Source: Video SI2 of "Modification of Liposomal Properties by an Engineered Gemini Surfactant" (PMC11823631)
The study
The authors add a nicotinic-acid-based gemini surfactant (NAGS; two positively charged pyridinium headgroups, two 16-carbon chains) to phosphatidylcholine membranes and test its effect on membrane structure and phase behaviour, using X-ray scattering, calorimetry and fluorescence microscopy. There are no cells; these are synthetic vesicles.

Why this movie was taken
It belongs to the cooling series on giant unilamellar vesicles of DMPC with 30 mol % NAGS, prepared hot by electroformation in sucrose solution and watched as they cool to room temperature. The text cites it with the 26 °C stage; the temperature is not printed in the frames. Single-panel greyscale epifluorescence. The dye DiI-C12 (2 mol %) prefers disordered lipid, so bright means dye-rich and dark means dye-poor membrane. The printed clock runs from 415 to 435 s (205 frames, so about 0.1 s apart if evenly spaced; its zero point is not stated). Scale bar 20 µm.

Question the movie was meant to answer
At this stage of cooling, what do the bright and dark regions of the membrane look like, and does their behaviour over time indicate whether the bright phase is fluid or solid?

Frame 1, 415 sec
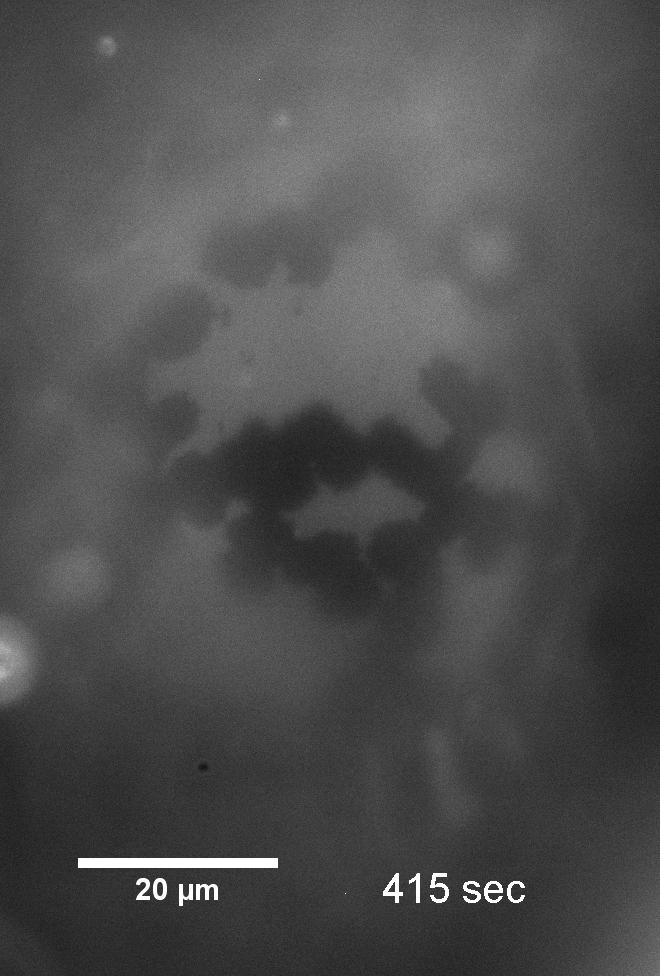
This giant vesicle is a closed lipid bilayer of DMPC and the double-chained, doubly charged surfactant NAGS, with no cell machinery, so its pattern arises from lipid packing alone. On cooling, some lipid orders first and expels DiI-C12, leaving dye-poor domains within dye-rich membrane. Pure DMPC melts near 24 °C, so at the cited 26 °C the ordered domains are probably enriched in NAGS, whose longer chains and headgroup pairing with phosphatidylcholine could favour packing, though dye contrast cannot show composition.

The dye-poor domains, several micrometres wide, have joined into a scalloped band around a dye-rich island about 14 µm long. What is apparently the same vesicle, in the study's earlier movie, carries the same lobes as smooth, rounded domains touching without rounding into one. Here the gaps between them have narrowed, the edges are more jagged, and small dark specks, some in touching pairs about 1 µm apart, lie in the dye-rich membrane, where I find none earlier. Probably more lipid has ordered on cooling. Between two fluids, line tension would quickly round such corners, so at least one phase is probably solid-like, most likely the dye-poor one.

One frame cannot show whether the dye-rich phase flows. The test is whether the specks drift relative to the large domains, and whether borders move or relax.

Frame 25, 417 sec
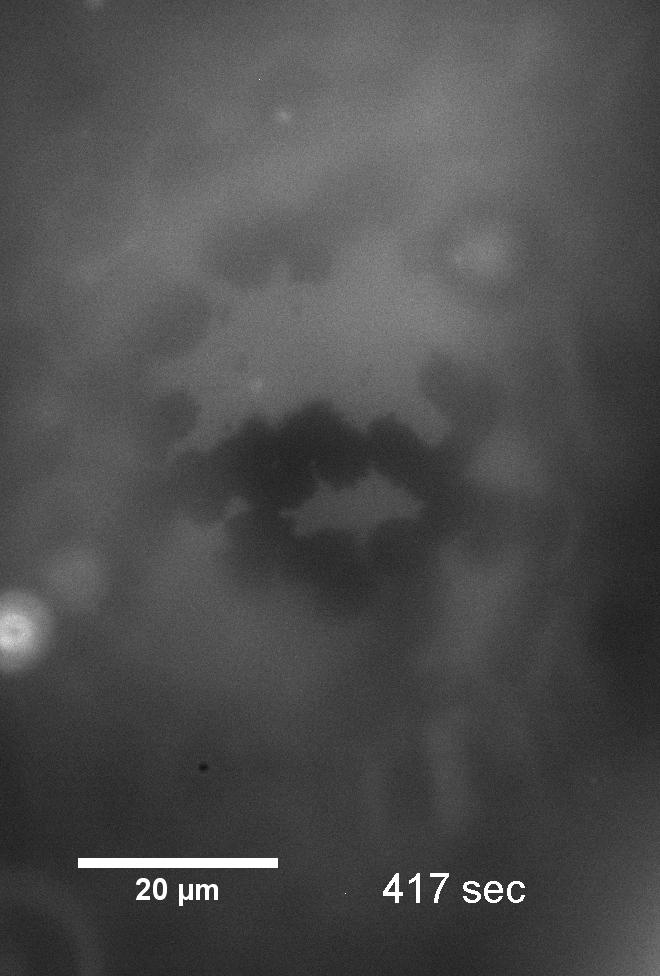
The dye-poor domains keep their lobed outlines and spacing for two seconds, and the dye-rich island keeps its angular form, with no rounding or merging. In fluid–fluid membranes, line tension usually smooths micrometre-scale corners within about this time, so the persistence strengthens the case that the dye-poor phase is ordered and solid-like. Cooling drives no visible domain growth over so short a time. Softer outer domains and the lower contrast probably reflect a focus change rather than lipid remixing.

The dye-rich phase gives a first hint of being fluid. Its small dark specks move unequally against the large domains: the single one in the open centre wanders by up to about half a micrometre and returns, a pair near the bright spot ends about 0.7 µm away, and a fainter pair nearer the band shifts by about 1.5 µm. All are faint, so this is only suggestive. The bright spot flickers and moves about 1.4 µm, mostly alongside the dark band; it may be a small vesicle lying above or below the bilayer. Separate bright vesicles nearby drift several micrometres, probably carried by flow in the sucrose solution, while the large domains barely move.

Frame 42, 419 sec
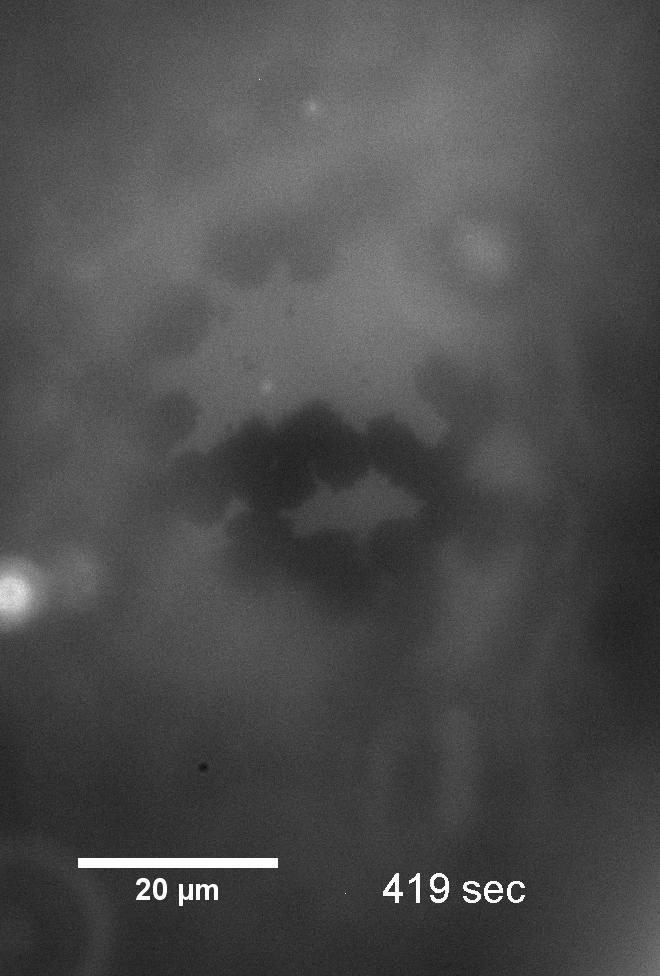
The dye-rich phase now looks more likely to be fluid. Its dark specks shift by about 0.6–1 µm relative to the large domains, and in different directions: the one in the open centre moves one way while the touching pair near the bright spot moves the other. That pair also turns by roughly 40° within the first second yet stays together. Irregular steps and turns of this size fit Brownian motion of small inclusions in a fluid bilayer; in a gel, they would be almost fixed. The bright spot wanders a little away from the dye-poor band, then back and sideways, by up to about 1 µm, but it could be a vesicle just off the membrane, so the dark specks are the better test, although they are faint.

The large dye-poor domains keep their lobes, and the island its sharp points, consistent with a solid-like phase framing a mobile one. Nearby free vesicles move 3–4 µm in different directions, one upward past the giant vesicle's flank and another sideways, so a single uniform flow is unlikely to explain all the motion.

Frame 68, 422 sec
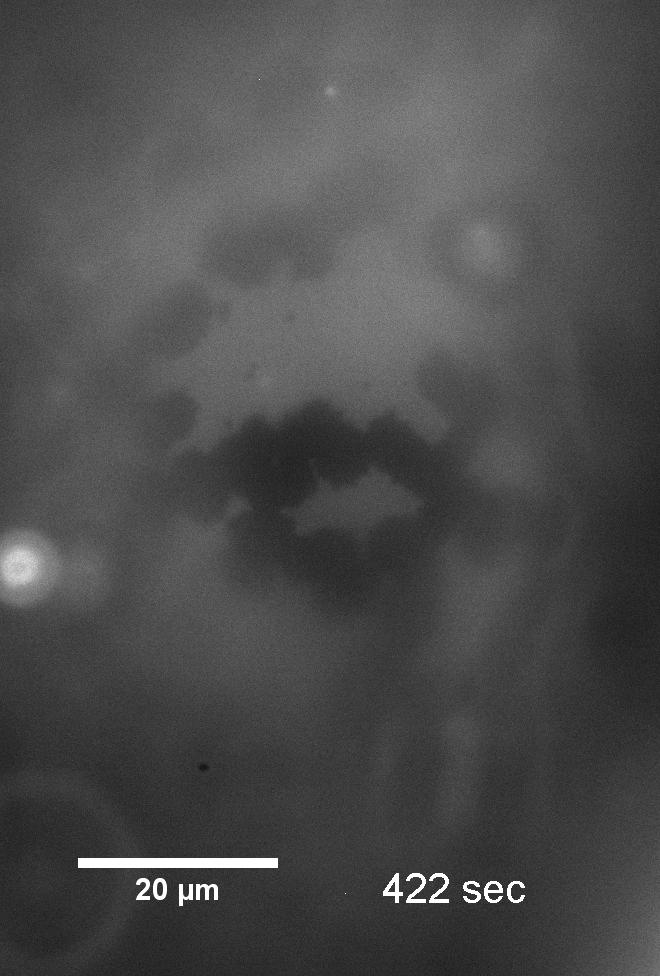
The dye-poor domains still behave as a rigid framework: their lobes, the gaps between them and the island's sharp points persist, with no rounding or merging over more than two seconds. Evidence for a fluid dye-rich phase now rests on the small dark specks. The central one, the pair near the bright spot and the fainter pair beyond it shift by roughly 0.6–1.1 µm relative to the large domains. This time all of them move toward the dark band, so local flow in the membrane, or a slight tilt of the vesicle, may add to diffusion, and the interval is poor evidence for independent motion. A speck touching an outer dye-poor domain hardly moves, as if held by it.

The bright spot is weaker evidence. It fades within about the first second and stays faint while nearby domain edges remain sharp, so it probably moved out of focus as a small vesicle beside the bilayer rather than an inclusion within it.

Free vesicles outside rise at different rates. A large, faint one moves about 6 µm and a small bright one about 3 µm, mostly early on, probably through flow in the sucrose solution. Their motion therefore says nothing about membrane fluidity.

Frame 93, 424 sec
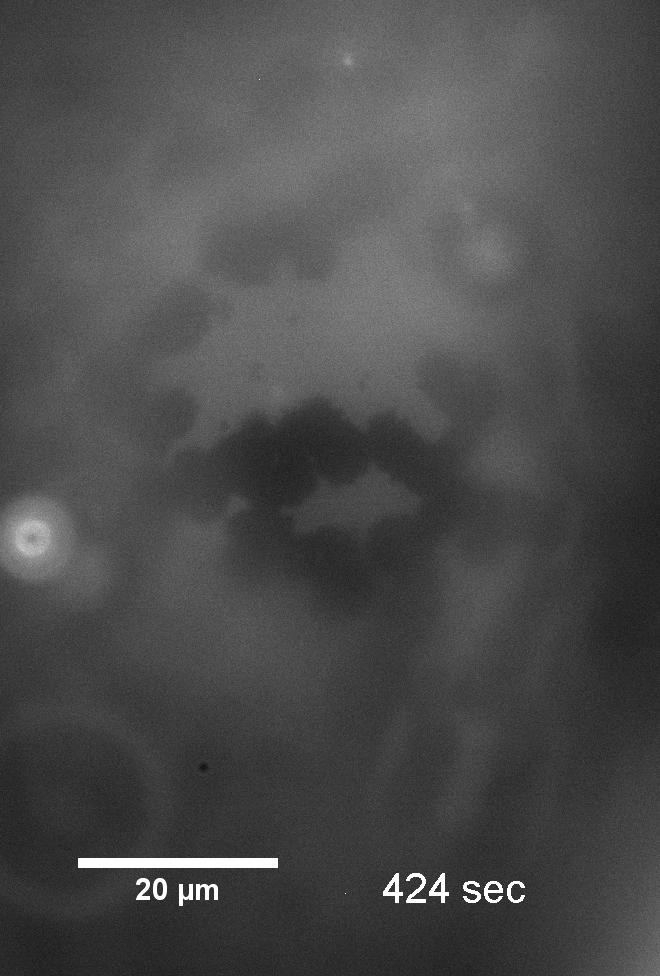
The dye-poor domains again behave as a rigid framework. Over about two seconds their lobes, gaps and the island's sharp points persist, while much of the surroundings moves, so passing fluid does not visibly deform them.

The dye-rich phase gives a quieter signal than before. Its dark specks mostly keep their arrangement and end within about half a micrometre of their starting places, with some wobble. In fluid bilayers, inclusions this small often wander a micrometre or so in that time, so the shifts fit a fluid phase that is viscous, or specks that are confined, but do not rule out a stiffer one. The blurred bright spot moves about 1.5 µm toward the dark band, farther than the specks, supporting the view that it is a vesicle beside the bilayer.

Free vesicles still drift: the large faint one by about 7–8 µm and the bright one by roughly 3 µm, its changing rings probably reflecting movement along the focus axis.

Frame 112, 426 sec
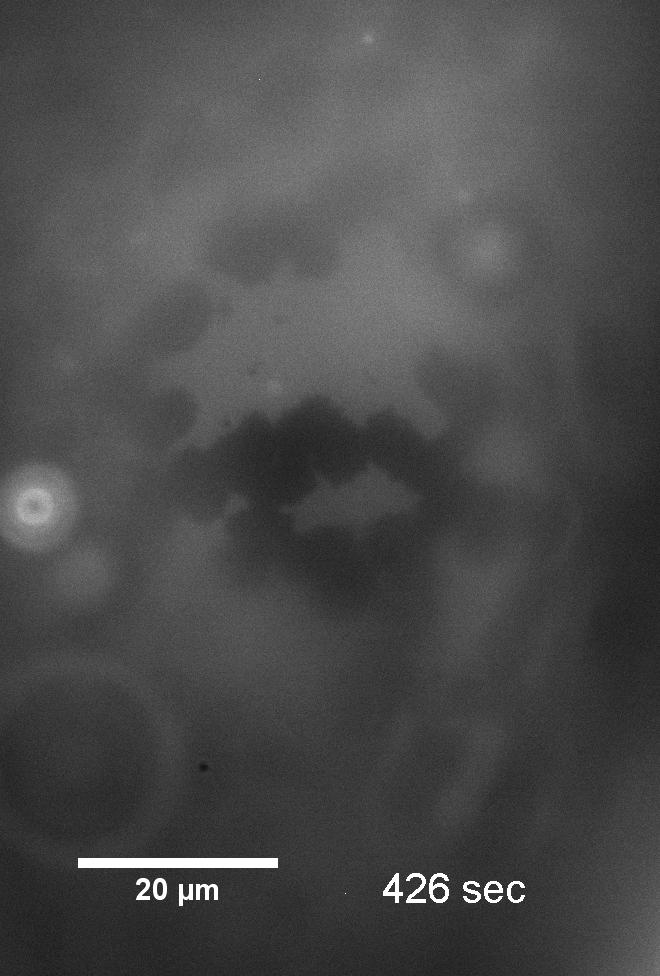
The dye-rich membrane again looks fluid. The dark speck in its open centre moves about 1.4 µm sideways relative to the large domains, mostly in the middle of the interval, while the pair of specks near the bright spot ends only about 0.2 µm away and a fainter pair nearer the band shifts by about 0.7 µm in the opposite direction. Unequal and opposed steps fit small dye-poor patches diffusing separately in disordered lipid, and are hard to explain by sliding of the whole vesicle. This weakens my earlier suggestion that a stiff dye-rich phase restrains all the specks, though a few faint specks are limited evidence.

The dye-poor domains still keep their lobes, and the island its sharp points, as expected of a solid-like phase. The bright spot moves more than 1 µm away from the band and back, and becomes a little more distinct while the domain edges change little, consistent with a small vesicle moving back toward focus beside the bilayer.

Outside, the bright vesicle moves about 3 µm and the large faint one about 5 µm, yet a dim neighbour barely moves. They probably lie at different depths in uneven flow.

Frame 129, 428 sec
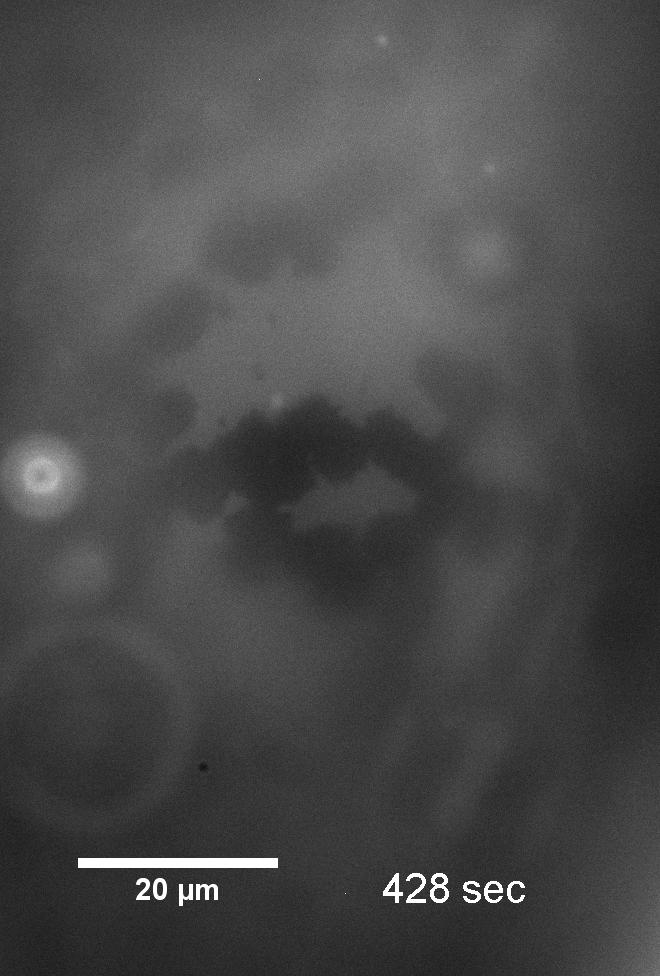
The dye-rich membrane gives a clear sign of being fluid: its small dark specks move independently. Relative to the large domains, the pair nearest the bright spot shifts about 0.7 µm one way, the single speck in the open centre about 0.5 µm the opposite way, and the fainter pair nearer the dye-poor band about 1 µm toward it. Drift, or sliding of the whole sheet, would move them together, so they are probably small dye-poor patches diffusing in disordered lipid. They remain faint.

The dye-poor lobes and the island's sharp points again hold, as expected of a solid-like framework.

The bright spot jumps about 1.5 µm to the band's edge early on, then stays there with only small sideways shifts. This reopens whether it is a vesicle off the bilayer: an object in or attached to the fluid membrane could be stopped by a solid border, though one pause may be chance.

Free vesicles outside still drift 3–4 µm, while their dim neighbour barely moves.

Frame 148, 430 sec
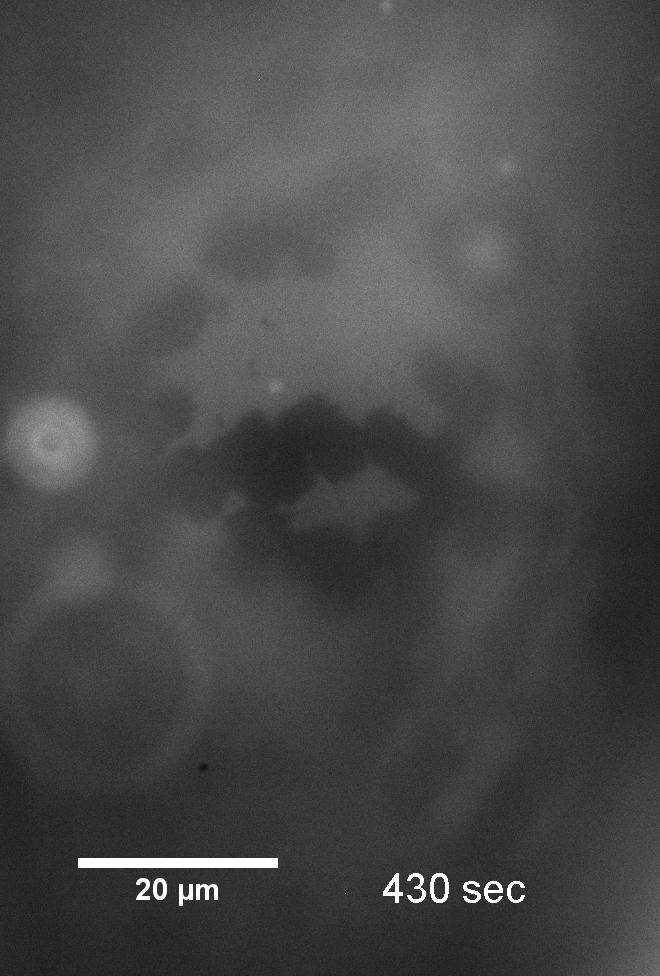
The bright spot does not stay held at the dye-poor border. For a little over a second it hovers there, then late in the interval it moves about 1.5 µm back over the dye-rich area. Its earlier pause therefore did not mean capture, although an object diffusing in fluid membrane could also meet a solid border and wander off. Because it leaves in roughly the direction in which nearby free vesicles drift, and looks crisper as it goes, a small vesicle just off the bilayer remains plausible.

The small dark specks shift about 0.5–0.8 µm relative to the large domains, again fitting dye-poor patches in a fluid phase. This time they share a sideways component and differ mainly along the other axis, so the evidence for independent motion is weaker than in the last interval.

The dye-poor lobes and the island's sharp points persist, as expected of a solid-like phase, while free vesicles outside travel 3–4 µm.

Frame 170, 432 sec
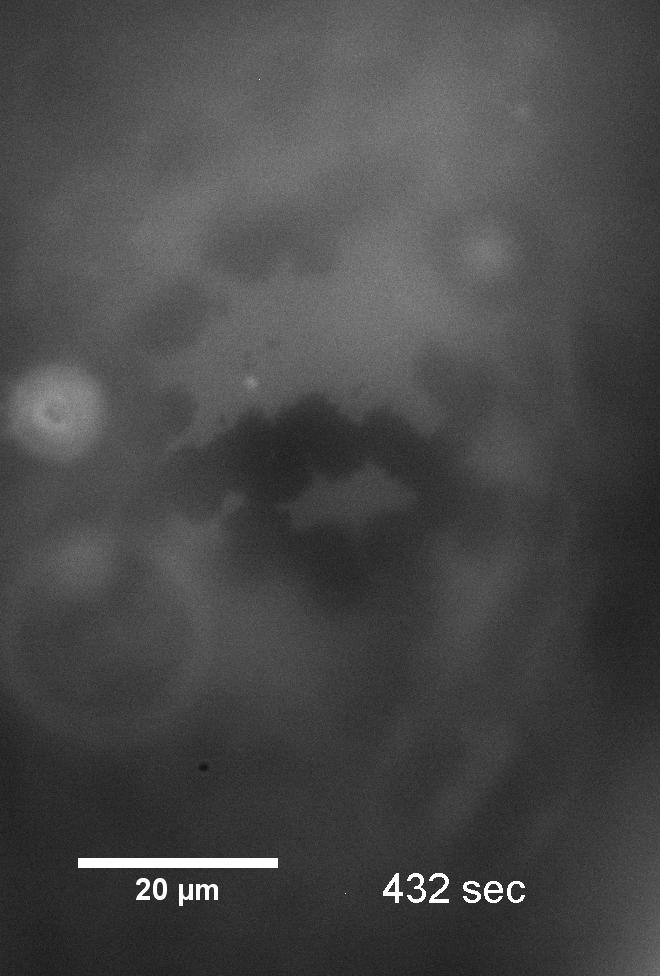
The dye-rich membrane gives its strongest evidence so far of being fluid, because two small dark specks in it move toward each other. The speck in the open centre shifts about 1.5–2 µm toward the dye-poor band, mostly in the first half, while the one nearer the band ends about 1 µm farther from it, cutting their separation from roughly 5 to 3 µm. Sliding of the whole sheet cannot produce opposed steps, and the central speck moves against the free vesicles' drift. Both are probably small dye-poor patches diffusing in disordered lipid, though still faint. In a gel they would barely move.

The dye-poor lobes and the island's sharp points do not relax or merge, again fitting a solid-like phase.

The bright spot hovers for about a second, then travels nearly 3 µm along the border without visibly dragging the specks with it. It could be a vesicle just off the bilayer or something mobile attached to it. Free vesicles outside drift about 3–6 µm.

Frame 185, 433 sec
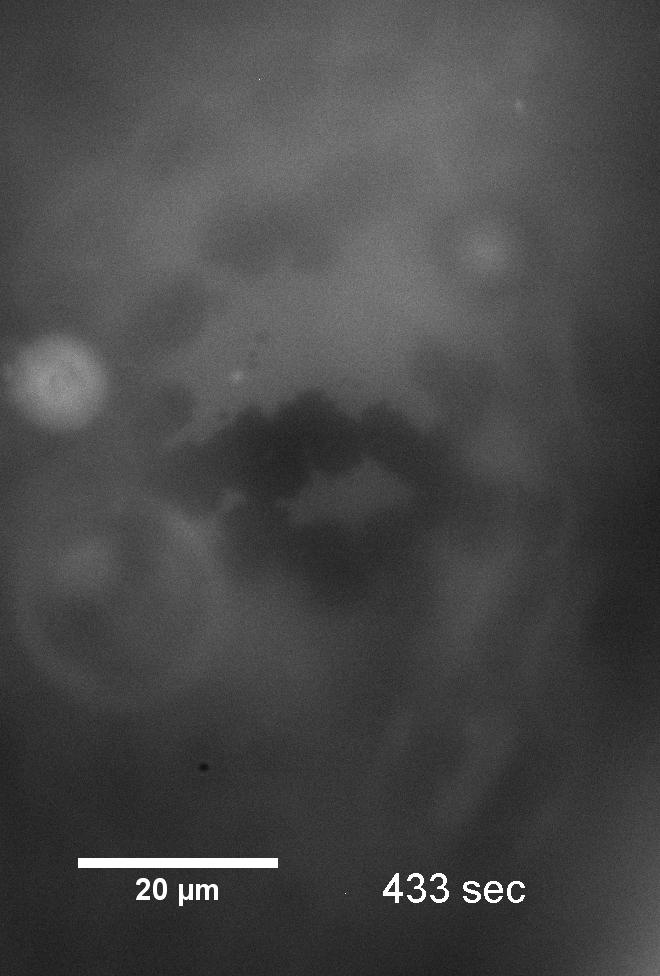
The dye-rich membrane again behaves as a fluid, though its specks make smaller steps than in the previous interval. Relative to the large domains, the dark speck in the open centre shifts by only about 0.4 µm and the pair of specks nearer the band by about half a micrometre, in opposite sideways directions, so their separation closes from roughly 3.1 to 2.7 µm without visible merging. Opposed steps fit separate diffusion of small dye-poor patches in disordered lipid. The approach has now lasted two intervals, so attraction or local flow is possible, but chance steps remain a sufficient explanation. The two specks of the pair stay about 1 µm apart, touching or nearly so, without fusing into one.

The dye-poor domains keep their lobes, and the island its sharp points, supporting a solid-like phase. Some lobes look softer, probably through a slight focus change and overlapping light from the large faint vesicle, which moves about 4 µm toward and alongside them, rather than through melting.

The bright spot wanders: sideways, briefly toward the dark border, then back, ending about 1.3 µm away. That irregular path neither places it in the bilayer nor rules that out. The bright free vesicle rises about 3 µm.

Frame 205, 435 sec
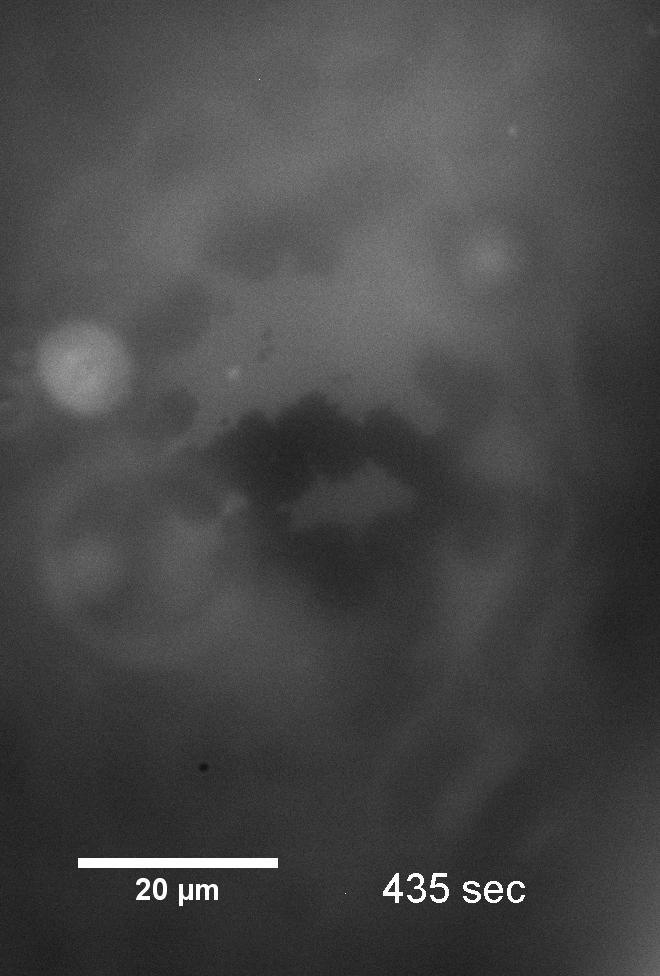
The dye-rich membrane still looks fluid at the end of the sequence. The dark specks in its open area move away from the bright spot, against the nearly still large domains: the pair nearer the band by about 1.2 µm, the single one by roughly half that. The gap between the single speck and the nearer member of the pair closes from about 2 to 1.5 µm without visible merging. Part of this motion is shared, so local flow may add to diffusion, but unequal steps still fit separate, probably dye-poor patches in disordered lipid.

The dye-poor lobes and the island's angular form persist, as they have for about 20 seconds, and the island's area has stayed near 54 µm², so the dark phase neither grew nor relaxed measurably. The separate domain on the far side of the open membrane has crept about 0.9 µm relative to the band over the whole movie, through slow drift in the fluid phase or slight rolling of the vesicle. The band's outer end pales as the large faint vesicle moves 4–5 µm across it, so overlapping light, not melting, is the likelier cause.

The bright spot wanders within about 1.5 µm and still cannot be placed. Together, mobile specks and fixed borders support a fluid bright phase beside a solid-like dark one, though composition was not measured here.

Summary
This giant vesicle is a lipid bilayer of DMPC and the gemini surfactant NAGS, so chain packing and mixing alone make its pattern. Its membrane has already separated by 415 s. Lobed, DiI-poor domains several micrometres wide, some joined into a scalloped band, border DiI-rich membrane and enclose a pointed island about 14 µm long. The dye-poor lipid is probably ordered and NAGS-enriched, but neither order nor composition was measured.

Over 20 seconds the large domains keep their lobes and edges, and the island's area stays near 54 µm², so the dark phase neither grows nor relaxes measurably. The island's downward point is sharp only at the start and then blurs along with the lobes beside it, which fits a focus change. One separate domain creeps about 0.9 µm relative to the band over the whole movie. Small dark specks in the dye-rich phase, one single and others in pairs, shift by up to about 2 µm per interval. The single one and the nearest pair close from about 7 to just over 2 µm apart, most steeply between 430 and 432 s. Free vesicles outside drift several micrometres, probably carried by flow.

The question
The bright phase is probably fluid, but viscous. It is continuous dye-rich membrane in which specks change their relative positions. Their steps are opposed between 426 and 428 s and between 430 and 432 s, which rules out whole-sheet sliding, and one pair turns while staying together. Tracked against the band, the specks spread at roughly 0.04–0.12 µm² per second, while specks beside the dark domains stay put within the tracking error. Gel-like membranes can be up to a thousand times more viscous than fluid ones (PMC6023006), so such motion is hard to reconcile with a gel. It is, however, about a tenth of what water drag alone would allow specks of this size (my estimate), which fits a membrane near its melting point. The specks are few and faint, and some of their motion is shared.

The dark regions are lobed, joined domains with jagged edges that do not relax from 415 to 435 s, fitting a solid-like phase. The bright spot and drifting vesicles are poor evidence, as they may lie off the bilayer. No frame measures temperature.

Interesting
1. The joined band is darker than the separate outer domains (415 s). It could differ in composition, or order in both leaflets rather than one. The study's earlier movie of apparently the same vesicle shows a similar fading away from the centre, so curvature and out-of-focus light are likelier. Confidence is low. Confocal sections with leaflet-specific dyes would test this.

2. The scalloped band records its own history. In that earlier movie the same lobes are smooth, rounded domains that drift, touch and stick without fusing into one round domain. Here the gaps have narrowed, the edges are rougher, and small dark specks have appeared in the bright phase. Further ordering at the edges and as new small domains would explain all three, but the change itself was not filmed. Continuous recording of cooling, with the temperature shown, would test it.

3. Paired specks stay about 1 µm apart for 20 seconds without fusing, and the single speck approaches one pair. Non-fusing contact fits solid-like patches, as with the large domains. Chance diffusion or local flow suffices for the approach, but attraction, or repulsion between charged domains at close range, is possible. I am fairly sure of the approach and unsure of any force. Tracking many pairs, with and without added salt, would separate these.

